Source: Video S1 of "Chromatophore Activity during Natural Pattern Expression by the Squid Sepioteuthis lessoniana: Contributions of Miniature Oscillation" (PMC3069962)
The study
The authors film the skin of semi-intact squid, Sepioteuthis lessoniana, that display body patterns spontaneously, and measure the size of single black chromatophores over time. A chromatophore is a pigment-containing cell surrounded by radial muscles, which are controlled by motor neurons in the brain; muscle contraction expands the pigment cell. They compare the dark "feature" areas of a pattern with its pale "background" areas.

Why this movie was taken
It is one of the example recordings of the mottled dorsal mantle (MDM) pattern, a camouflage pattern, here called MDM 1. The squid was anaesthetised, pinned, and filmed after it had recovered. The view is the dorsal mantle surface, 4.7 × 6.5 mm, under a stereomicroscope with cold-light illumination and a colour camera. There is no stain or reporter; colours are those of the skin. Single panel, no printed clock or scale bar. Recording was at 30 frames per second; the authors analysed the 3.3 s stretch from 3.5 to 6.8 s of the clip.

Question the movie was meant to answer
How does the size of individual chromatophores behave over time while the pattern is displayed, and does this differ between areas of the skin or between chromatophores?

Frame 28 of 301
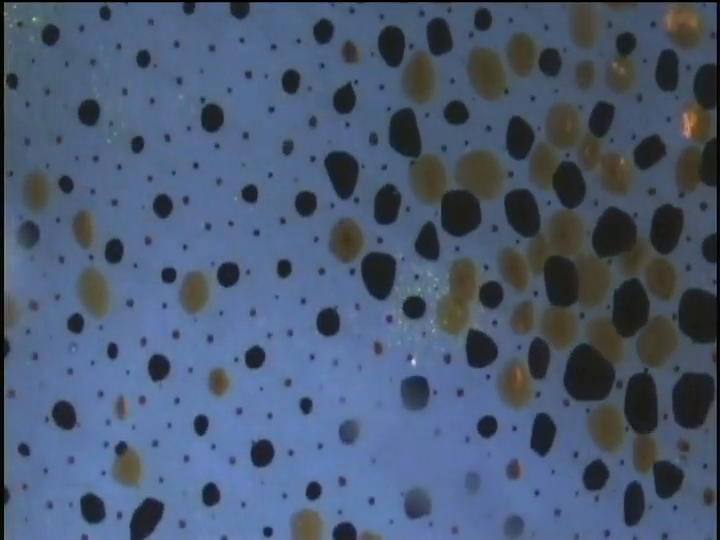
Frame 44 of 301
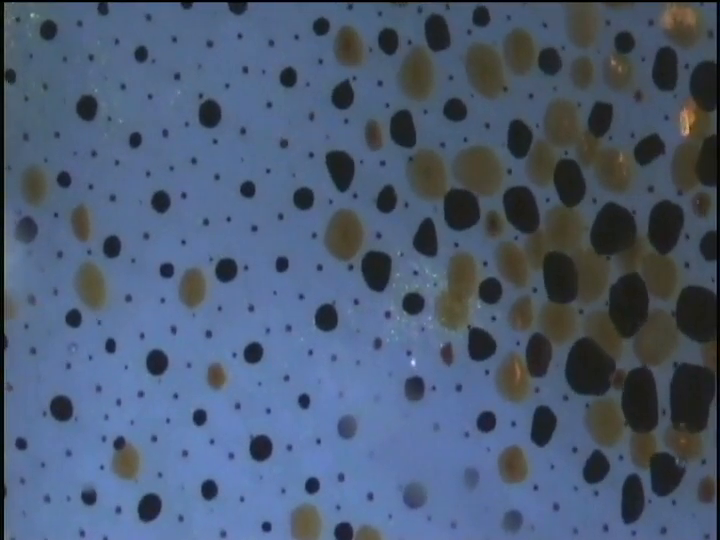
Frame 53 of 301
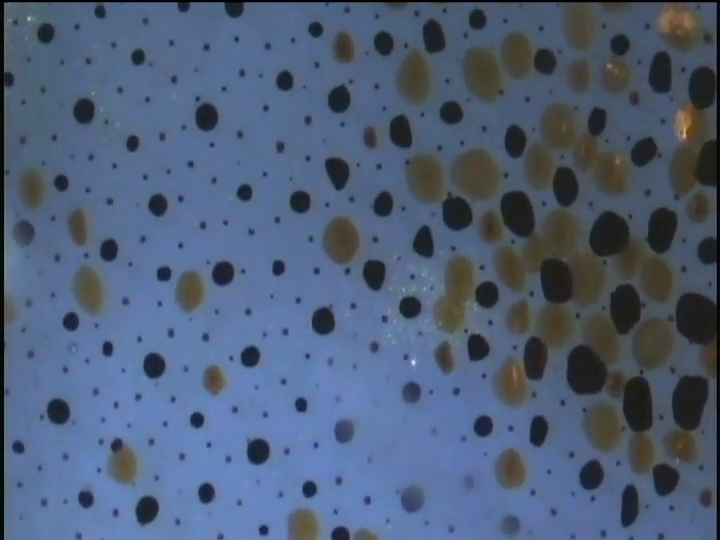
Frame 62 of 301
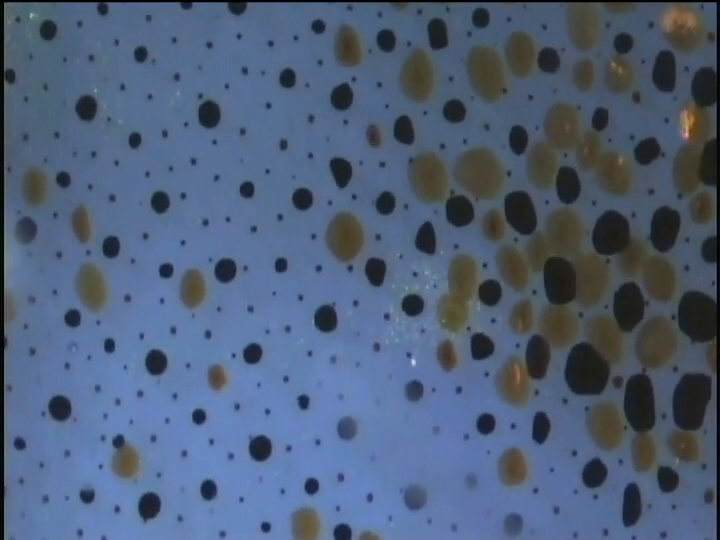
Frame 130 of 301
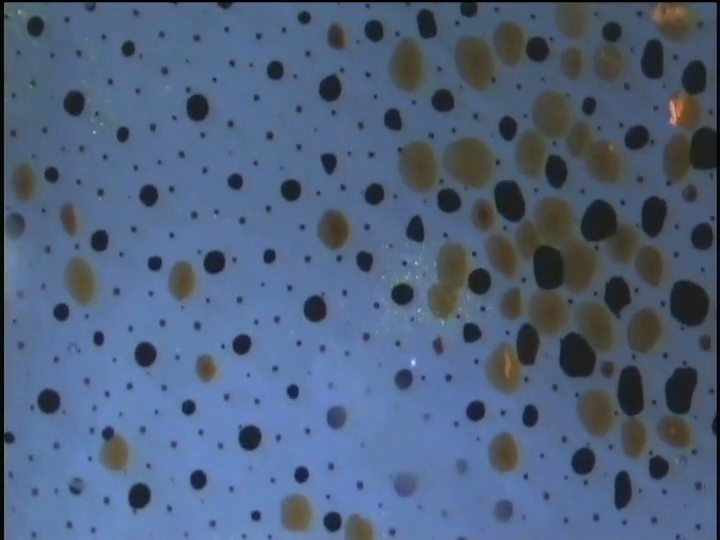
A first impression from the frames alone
The dark feature is held by irregular pulses of expansion, not by steady tension, while background black cells stay nearly still. Seen: the rectangular cell, large polygon, oval and others widen and narrow repeatedly, often within about 0.1 s, while the overall mottle looks stable. Most sparse-skin black discs vary by only about 1-3% in the traces described in the notes. Known: chromatophore size follows radial muscle contraction under motor drive. Inference: the brain keeps the feature dark with repeated partial contractions around an average, so a seemingly static pattern is dynamic at the level of single cells. The background discs are probably near their relaxed size, with little phasic drive.

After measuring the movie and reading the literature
Dark squid patches flicker while pale skin rests
In a squid's seemingly steady dark camouflage patch, the opened black pigment cells keep twitching several times a second, while nearly all black cells in the neighbouring pale skin stay at their resting size in this clip; this is what the source paper itself reports.

What cannot be tested here comes first: no movie contains a nerve cut, so the cause of the flicker rests on the source paper's own denervation. And the claim that the patch is held 'not by steady tension' is not shown.

A squid's dark camouflage patch is made by opening black pigment cells. The reader saw open cells keep widening and narrowing while black discs in pale skin stay still. That is real. I tracked 63 black cells after removing repeated frames. In the authors' own 3.3 s window all 24 cells opened beyond 1.1 times rest varied by more than 3%, 23 by more than 5%, while 35 of 39 unopened cells stayed within 3%. In the pale skin 26 of 28 were that still. Size-matched cells also differed (6.4% against 1.2%), and still cells in the same images exclude focus, exposure and drift.

Two things went against the wording. On the patch side 8 of 32 cells were just as still, so opening, rather than place, separates the two kinds. And among opened cells, more opening does not mean more flicker (rank correlation 0.25, not significant; -0.42 in the second movie).

In the second movie of the same skin all 45 matched opened cells flicker, but so do 20 of 27 pale-side cells, now partly open. The still background belongs to this episode. Cells in a free-moving squid also fluctuate, with rougher tracking and no still control.

As for mechanism, denervated cells, though enlarged, lose the fast oscillation in the paper, which supports drive from the brain. But 14 of 24 opened cells stayed above 1.2 times rest through the window, 9 of 24 through the clip. Sustained opening with flicker on top fits, and the paper separates the two itself. Size alone cannot tell summed twitches from tonic tension.

This is the headline of the source paper. Figure 3B maps this very clip, pale cells below 1.5 Hz and patch cells mostly above; Figures 1, 2, 5 and S1 give traces, histograms, denervation and waveform. It is a correct rediscovery.

One leftover: in the pale skin of the second movie 7 of 9 cells with large resting size stayed shut against 2 of 18 small ones (p=0.001), although the shut cells open in the all-dark flash. In the patch this was absent or not significant (p=0.69 and 0.12). It is one episode in one animal, found after the fact; recent work already suggests innervation layered by cell colour and depth (PMC13345625). I give it about one chance in six.

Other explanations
(a) Image artefact (focus, exposure, drift, repeated frames): still, size-matched cells in the same frames at 1-2%, duplicates removed; 2%. It does explain the x 23 cell.
(b) Respiratory or mantle movement: quiet cells share a small signal (pair r 0.30 in S1, 0.48 in S2) at 1.5% amplitude; active-quiet correlation is 0.09 and 0.02 in S1 but 0.20 in S2, so movement contributes a little; 3% as main cause.
(c) Peripheral or myogenic flicker: against, denervated enlarged cells lack it (Fig 5), but only at 6 days and not in this skin; 5%.
(d) Location itself rather than opening: against, 8 of 32 still cells on the patch side in S1 and flickering opened cells in the S2 background. Location still matters as where cells are opened.

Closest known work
PMC3069962 (opened, full text and figures): same clip, same result, with frequency, synchrony and denervation. Left over: variation relative to each cell's own rest, and the size link in the novel case.
PMC13345625 (opened by keyword): mentions spontaneous flicker in resting cephalopods and suggests innervation may be stratified by depth and colour/age, noting inactive younger orange cells within active fields. Nearest to the novel case; differs in species and in comparing colour classes, not resting size within black cells.
PMC12303566 and PMC8250766 (opened by keyword, no match for oscillation or flicker): tracking tool; squid startle expansion.

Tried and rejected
'Flicker grows with opening': true between opened and unopened cells, not within opened ones (S1 rho 0.25, n.s.; S2 rho -0.42). Periodic rhythm: spectral peaks are broad (median 1.8 Hz, 7% of power, flat 1.1%), so 'irregular' is fair but limited by 20 images/s and 3.3 s. Fast-rise, slow-fall shape: weak in my traces (skew 0.26 active, 0.14 quiet), not confirmed. Brightest-channel threshold merged brown and black cells, replaced by red. Cell x 23 excluded as artefact. S3 was not split into areas. Size class as a rule for the whole skin: not supported in the patch. Searches 22-24, 27, 35 gave no report of the size effect.

